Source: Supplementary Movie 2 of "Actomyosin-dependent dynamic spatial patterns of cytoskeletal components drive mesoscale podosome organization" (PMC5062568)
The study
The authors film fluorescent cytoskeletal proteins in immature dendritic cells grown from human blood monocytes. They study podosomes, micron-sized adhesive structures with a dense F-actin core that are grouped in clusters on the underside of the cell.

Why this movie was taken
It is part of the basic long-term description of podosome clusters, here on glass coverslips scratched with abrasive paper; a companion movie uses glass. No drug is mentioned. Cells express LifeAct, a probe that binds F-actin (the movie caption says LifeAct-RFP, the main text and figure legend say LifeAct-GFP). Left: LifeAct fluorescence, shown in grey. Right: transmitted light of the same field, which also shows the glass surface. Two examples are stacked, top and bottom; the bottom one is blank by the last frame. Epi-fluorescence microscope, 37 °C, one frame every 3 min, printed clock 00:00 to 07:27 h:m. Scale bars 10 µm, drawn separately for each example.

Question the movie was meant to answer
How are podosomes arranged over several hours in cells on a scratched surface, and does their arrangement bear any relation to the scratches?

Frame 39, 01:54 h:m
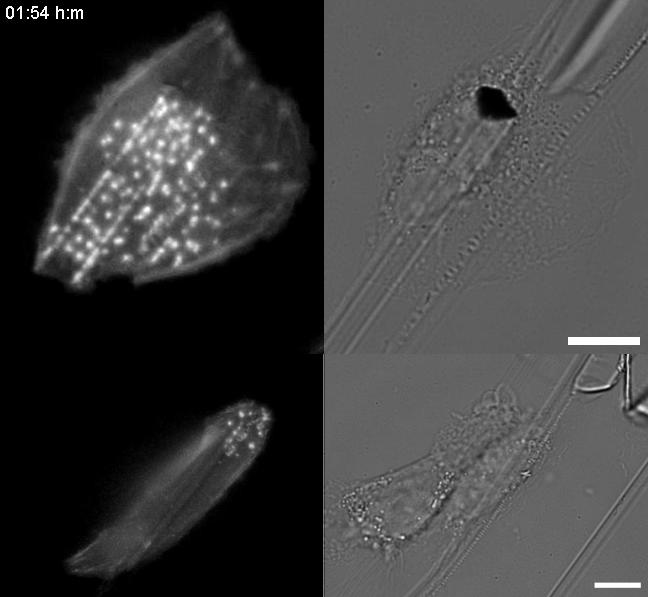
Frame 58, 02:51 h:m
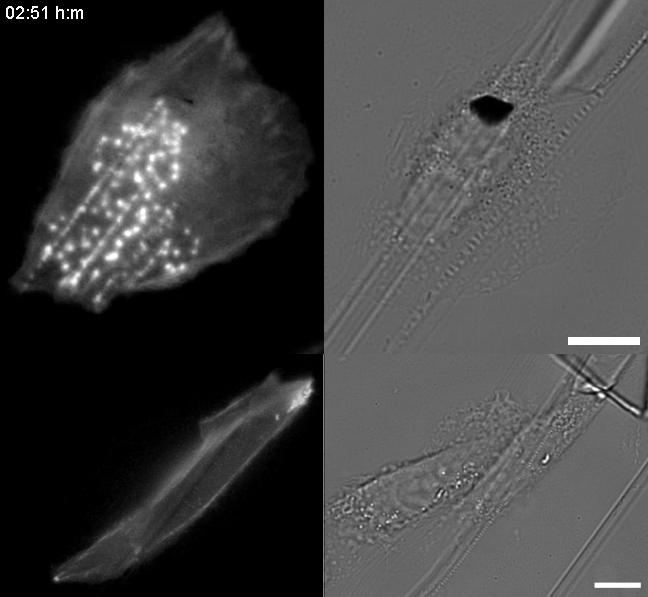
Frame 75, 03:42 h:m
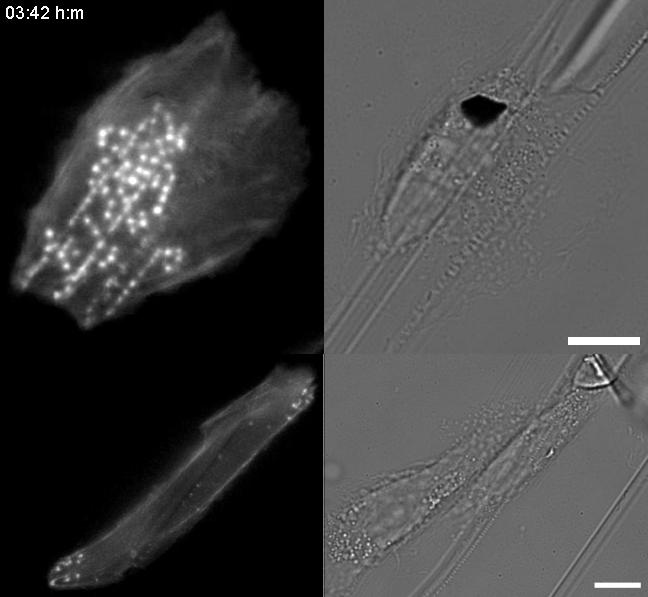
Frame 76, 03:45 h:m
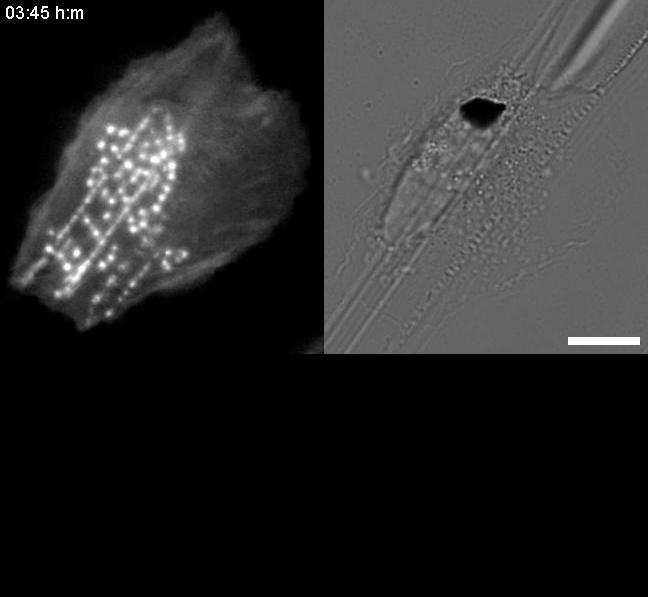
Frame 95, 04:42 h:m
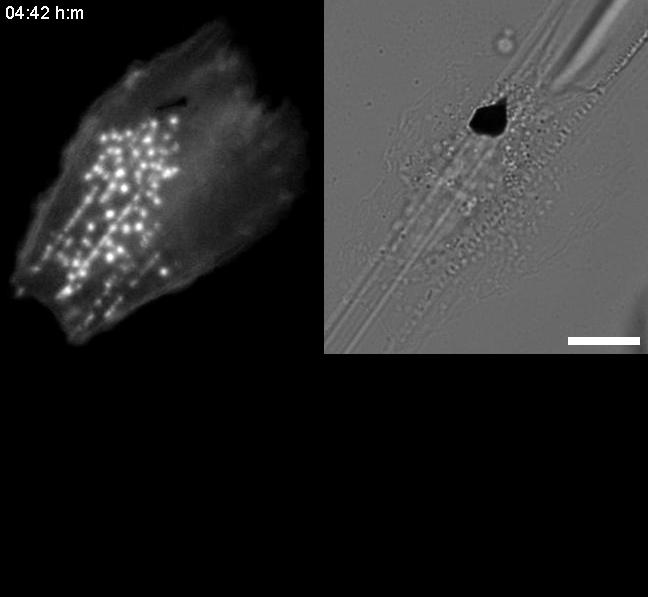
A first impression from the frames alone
One flank loses its podosomes within about 10 min, then stays spread and nearly core-free for over five hours. Seen: nearly all cores in the outer flank vanish between 01:45 and 01:54, while the number on and between the two main scratch rows hardly changes. The flank keeps its area to 07:27 and almost no cores return. Established: individual cores normally turn over within minutes, so staying empty for hours means that new cores repeatedly fail to form there. Inference: the cell holds two long-lived ventral states side by side, one podosome-permissive over the grooves and one refractory. Local RhoA/myosin tension, loss of an integrin scaffold, or a limited pool of nucleators drawn to the grooves could each cause this. Clusters on plain glass also leave spread areas, so the grooves may not be needed for it.

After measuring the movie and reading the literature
Podosomes abruptly desert part of a spread cell
In one immune cell on scratched glass, most of one side loses its tiny adhesive actin dots, largely within about ten minutes, and stays flat and almost dot-free for five hours; one cell on smooth glass in the same paper does much the same, so scratches are not required.

What could not be tested comes first: these movies carry no reporter for integrin, RhoA or myosin and no image of contact with the glass, and one cell per surface cannot show whether grooves bias where podosomes survive.

In the one suitable cell on scratched glass, cores cover most of the underside at first. The outer flank thins slowly for about 100 minutes, then its upper two thirds empty fast: 20 cores at 01:45, 7 at 01:54, 1 by 02:12, and at most 2 from 02:30 to the end. The flank stays spread, shrinking by about 17% late on. Planted cores are found 89-100% of the time. Cores over the main scratches do not fall (71 to 75).

The first account was too broad. The lower flank kept 13-22 cores through this period and emptied over about three hours. The flank also contains a third scratch; cores on its upper stretch vanished, while those on its lower stretch lasted longer. A groove is therefore not enough to keep cores, though it may help.

On plain glass, one of two cells can be timed. Its lower cluster goes from 57 cores to none in ten minutes and the area stays spread and almost empty for over two hours; later detections are edge actin. So 2 of 2 timeable cells, one per surface, show the behaviour, and scratches are not required. Against a full match, runs of emptiness over five hours cover more of the scratched cell (0.23 vs 0.11).

The cause is unknown. In the glass cell the surviving cluster grows from 38 to 58 cores, but the total falls from 80 to 59; in the scratched cell the total falls from 114 to 84 with little gain elsewhere. A shared limited pool may contribute but does not account for the loss. The rim dims and no clear bundles appear, which does not favour contraction. Loss of an integrin scaffold, known to outlive cores in mouse dendritic cells, is plausible but untested, and partial lifting of the flank is not excluded.

The source paper shows this cell in Fig. 1b only to 82 minutes and describes clusters moving by formation at the front and dissolution at the rear. Supplementary Fig. 1 shows that clusters normally occupy only part of a cell. Reviews report the same front-rear turnover. What is left as new is the timing of two patch losses and the hours of emptiness after them: a modest case of known behaviour.

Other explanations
1. Grooves retain podosomes, flat glass loses them. For: main-scratch cores stable; lower third-scratch cores outlast neighbours. Against: upper third scratch empties; same event on plain glass; late cores appear left of the main scratches (left zone 4.5 to 8.1). As sole cause about 10%; as a positional bias about 40%, untested.
2. Limited pool drawn elsewhere. For: on plain glass the remaining cluster rises 37.7 to 57.5 as the lower falls 42.2 to 1.5. Against: the total still falls there, 79.9 to 59.0, and in the scratched cell 113.5 to 95.8 to 84.1 with only about +4 in the rest. A transient 83-90 at 01:57-02:00 fits a brief partial transfer. Contributes on glass; about 15% as driver here.
3. Local RhoA/myosin contraction. For: contraction-driven DC podosome loss is discussed in PMC4179490. Against: area kept, rim dims, no clear bundles. Untested directly; about 25%.
4. Loss of a long-lived beta2-integrin scaffold. For: PMC4179490 shows the scaffold outlives cores. No reporter here. Untested; about 30%.
5. Flank lifted from glass or out of focus. For: diffuse and rim actin dim together; later haze suggests a thicker cell body there. Against: rim stays in place for hours in both channels. No contact image; about 10-15%.
6. Detection, bleaching or drift artefact: not supported.

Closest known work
NEAREST: PMC5062568 (source, opened): cluster relocation by front formation and rear dissolution, and core-free spread areas. Left as new: timing of one patch loss and its hours of emptiness in two cells.
PMC4179490 (opened, passages): beta2-integrin framework in mouse DCs outlives cores and hosts repeated cores (about 17% at the same site); TLR or PGE2 signals dissolve podosomes. Differs: induced, cell-wide.
PMC3037472 (opened, passages, review): podosomes form at the front and disassemble at the back of a cluster in migrating myeloid cells. Differs: coupled to translocation.
PMC3609734 (opened, passages): cites LPS-induced loss with return after about 2 h. Differs: induced, whole cell.
PMC3230604 (opened, passages): tension-linked local disassembly of osteoclast sealing zones. Different structure.
PMC10202956, PMC13297140 (abstract openings only): podosome wave model; podosome/focal-adhesion balance.

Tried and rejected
Drift and repeated frames. Missed dim cores. Full compensation by surviving clusters: total falls in both cells. Grooves as sufficient protection. My first glass count suggested a partial return of cores at the end (29); the overlay shows edge actin, so I withdrew it. Lower cell of Movie 2: thin, podosomes at its tips, no outer flank to test. Movie 11 too short. First plain-glass cell: outline changes too much.

